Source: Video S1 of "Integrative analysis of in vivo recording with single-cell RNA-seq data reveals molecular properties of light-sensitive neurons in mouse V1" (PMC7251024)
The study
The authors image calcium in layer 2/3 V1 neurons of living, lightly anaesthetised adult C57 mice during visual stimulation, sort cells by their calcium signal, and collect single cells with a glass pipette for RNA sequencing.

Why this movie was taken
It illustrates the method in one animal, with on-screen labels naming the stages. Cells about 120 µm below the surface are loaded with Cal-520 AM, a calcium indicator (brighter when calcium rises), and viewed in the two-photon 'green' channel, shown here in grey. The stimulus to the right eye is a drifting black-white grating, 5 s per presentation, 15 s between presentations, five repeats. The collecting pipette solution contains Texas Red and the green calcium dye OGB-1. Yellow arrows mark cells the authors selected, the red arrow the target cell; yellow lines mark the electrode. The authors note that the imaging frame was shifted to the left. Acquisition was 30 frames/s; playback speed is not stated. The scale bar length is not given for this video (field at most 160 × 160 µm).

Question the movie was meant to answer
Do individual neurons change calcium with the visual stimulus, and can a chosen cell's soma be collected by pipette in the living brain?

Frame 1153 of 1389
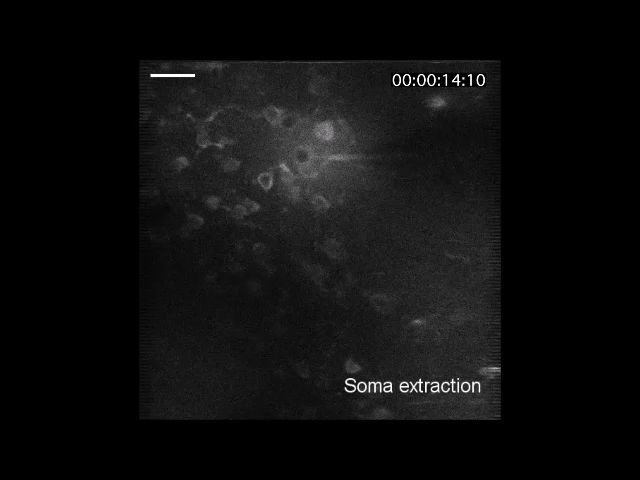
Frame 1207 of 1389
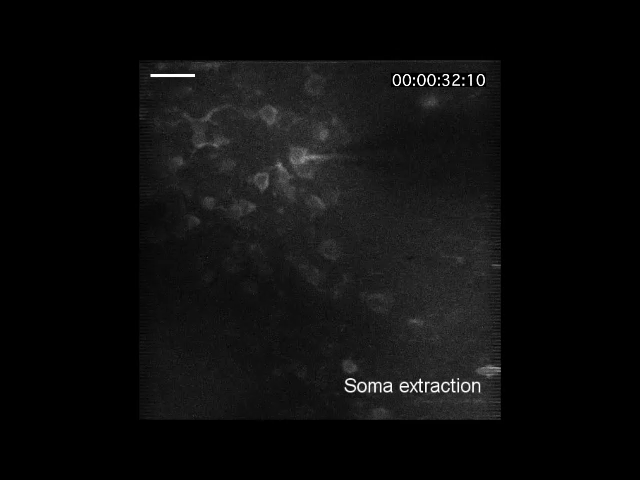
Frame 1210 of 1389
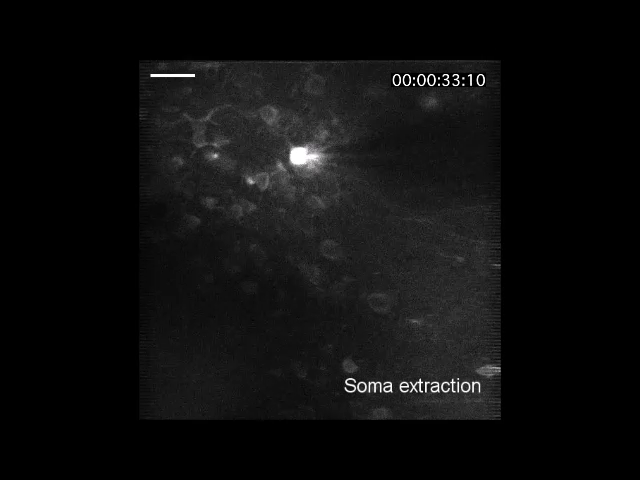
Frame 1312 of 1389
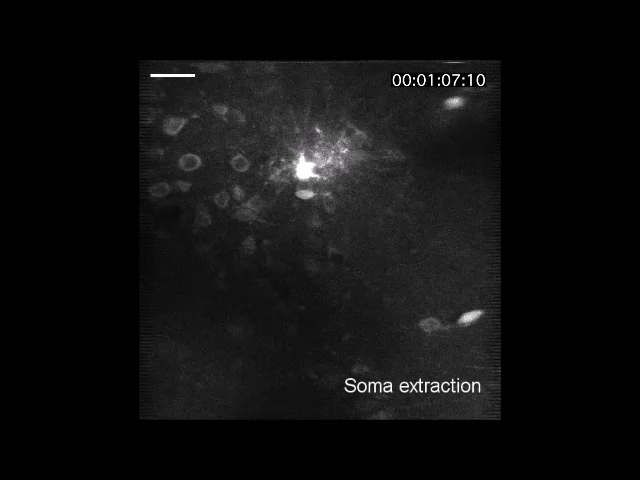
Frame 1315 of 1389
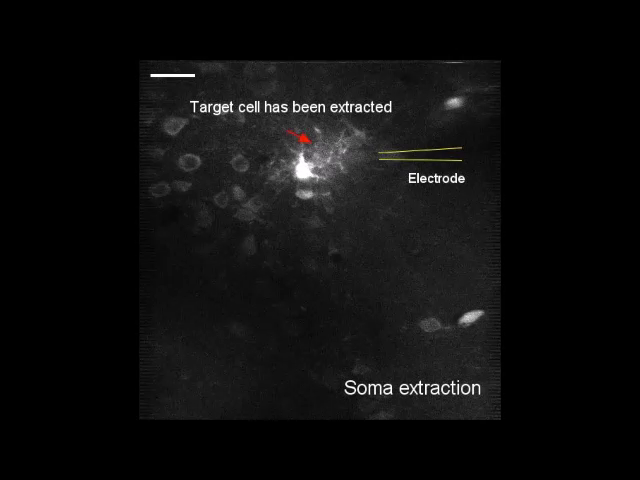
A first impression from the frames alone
Fine radiating arbour is bright before the neighbouring soma fills, suggesting backfilling from processes to soma. Frames: by about 38–40 s the saturated target has become a radiating, finely textured haze, while the neighbour is not saturated. At 46–50 s a pear-shaped soma fills to saturation, joined to the haze by a narrow neck, and it stays bright. Established: protoplasmic astrocytes have dense bushy arbours that surround neuronal somata, and AM dyes load them. Inference: the pipette may have opened a process of a cell wrapping the target, so that dye ran back to its soma. If that cell is an astrocyte, a targeted neuronal sample could carry glial RNA. Dye in the extracellular space, the target's own torn dendrites, or the target pulled aside could also fit.

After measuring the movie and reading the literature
Neighbour lights up when a neuron is harvested
In one animal, about ten seconds after a pipette broke open a single neuron, a separate, probably glial cell touching it lit up branches and all and stayed bright, most likely because calcium flooded it, although dye entering from the pipette cannot be excluded.

The decisive tests cannot be run: this movie shows no separate Texas Red channel, no cell-type marker, no z-stack and no second extraction. What follows is one event, in one animal (0 of 3 other movies show an extraction).

When the pipette breaks into the chosen neuron, the target flashes to saturation within a second and fades to a finely radiating halo with a darker centre. The first reader's observation holds: a pear-shaped soma beside it, joined by a neck, fills later and stays bright. There are two phases. For ten seconds after rupture the neighbouring soma barely changes (65 to 87). At 44 s a second rise begins. Large rises reach the upper arbour and neck first, then the soma, about 1-3 s later. At the first detectable onset, however, arbour and main soma box rise in the same second; only the lower soma is clearly later. The sequence is therefore real for the bulk of the signal but not clean at its start.

The filled cell is not the target pulled aside. During visual stimulation a bright, solid, process-bearing cell already sits at the same offset from the target. It gave no clear visual response in 5 of 5 trials, against 4 of 5 responses in the target. Shape and position suggest an astrocyte; a long thin process that brightens nearby, of unknown owner, leaves other identities open.

Dye backfill, the proposed mechanism, is possible but not required. The cell already held Cal-520; the pipette carried only 6 umol/L OGB-1, yet the soma outshone the pipette lumen and the arbour. A neighbouring ring-shaped cell flashed briefly during phase 2, as calcium would. Against calcium: no visible decay, slow filling of the long process, and bright solution visibly ejected from the tip before rupture. Tissue movement from about frame 1252 and a soma that was dim in this plane beforehand add uncertainty.

Branch-to-soma calcium surges in cortical astrocytes are published for sensory and locomotor triggers. Off-target RNA from neighbours' processes is a known Patch-seq problem, though astrocyte markers were rare in one reanalysis. The authors screened for it, dropping 4 of 58 cells for glial scores. The retrieved text, legend and figures viewed do not mention this neighbour. The movie shows that a glia-like cell touching the target was disturbed during sampling; it does not show contamination.

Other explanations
1. Dye backfill through an opened process (first reader), about 30%. For: continuous neck, sustained signal, slow filling of a long process, visible ejection of bright solution before rupture. Against: 10 s delay, soma brighter than source, dilute OGB-1. Thin processes look dim under optical resolution, so the brightness argument is not decisive.
2. Membrane tear with calcium entry during pulling, about 15%, overlapping the leading reading. For: tissue movement follows within 3-5 s. Against: phase 2 begins at frame 1243 while near cells are displaced <=0.3 px up to frame 1249.
3. Displaced target soma, about 5%. Against: pre-existing cell at the same offset, haze and soma visible together.
4. Extracellular cloud alone, <5%. Earlier ejections look diffuse and surround dark-centred cells; this is a sharp soma with fine texture.
5. Focus change alone, <5%; as a contributor, possible. Near cells keep correlations 0.78-0.94 through the rise, but depth movement of the neighbour itself is unmeasured.
6. Identity: interneuron or microglia, about 30%. For: long thin process. Against: dense bushy arbour, solid fill, 0 of 5 clear visual responses.

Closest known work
Nearest opened: PMC11649242, in vivo cortical astrocyte calcium starts in the arbour, reaches the soma past a threshold of about 23% of domains, then spreads outward. Same general order; there the trigger is sensory, identity is by SR101 and a genetic indicator. PMC10278990 (opened): locomotion-evoked calcium runs from distal processes to soma. PMC6187980 (opened): Patch-seq samples from slices carry off-target mRNA, likely from pipettes crossing neighbours' processes; inferred from RNA, not seen live. PMC10374462 (opened): microglial contamination extensive, astrocyte markers generally rare. PMC11089000 and PMC387267 (abstracts only). What is left as new: one filmed case of a glia-like neighbour being lit during in vivo harvesting of a neuron; the mechanism is not established.

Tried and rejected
Displaced target: rejected by the pre-rupture position. Extracellular cloud alone: rejected by texture and comparison with earlier ejections. Single-phase timing: replaced by two phases. 'Opposite arbour rises after the soma' as proof of calcium: withdrawn, because clipping makes the soma half-rise look early and tissue movement coincides with the right-arbour rise. 'Arbour first' at first detection: not supported for the main soma box. Colour separation: channels are equal grey. S2-S4 as replicates: no extraction. Searches for injury- or patch-evoked astrocyte calcium in vivo: no match found.

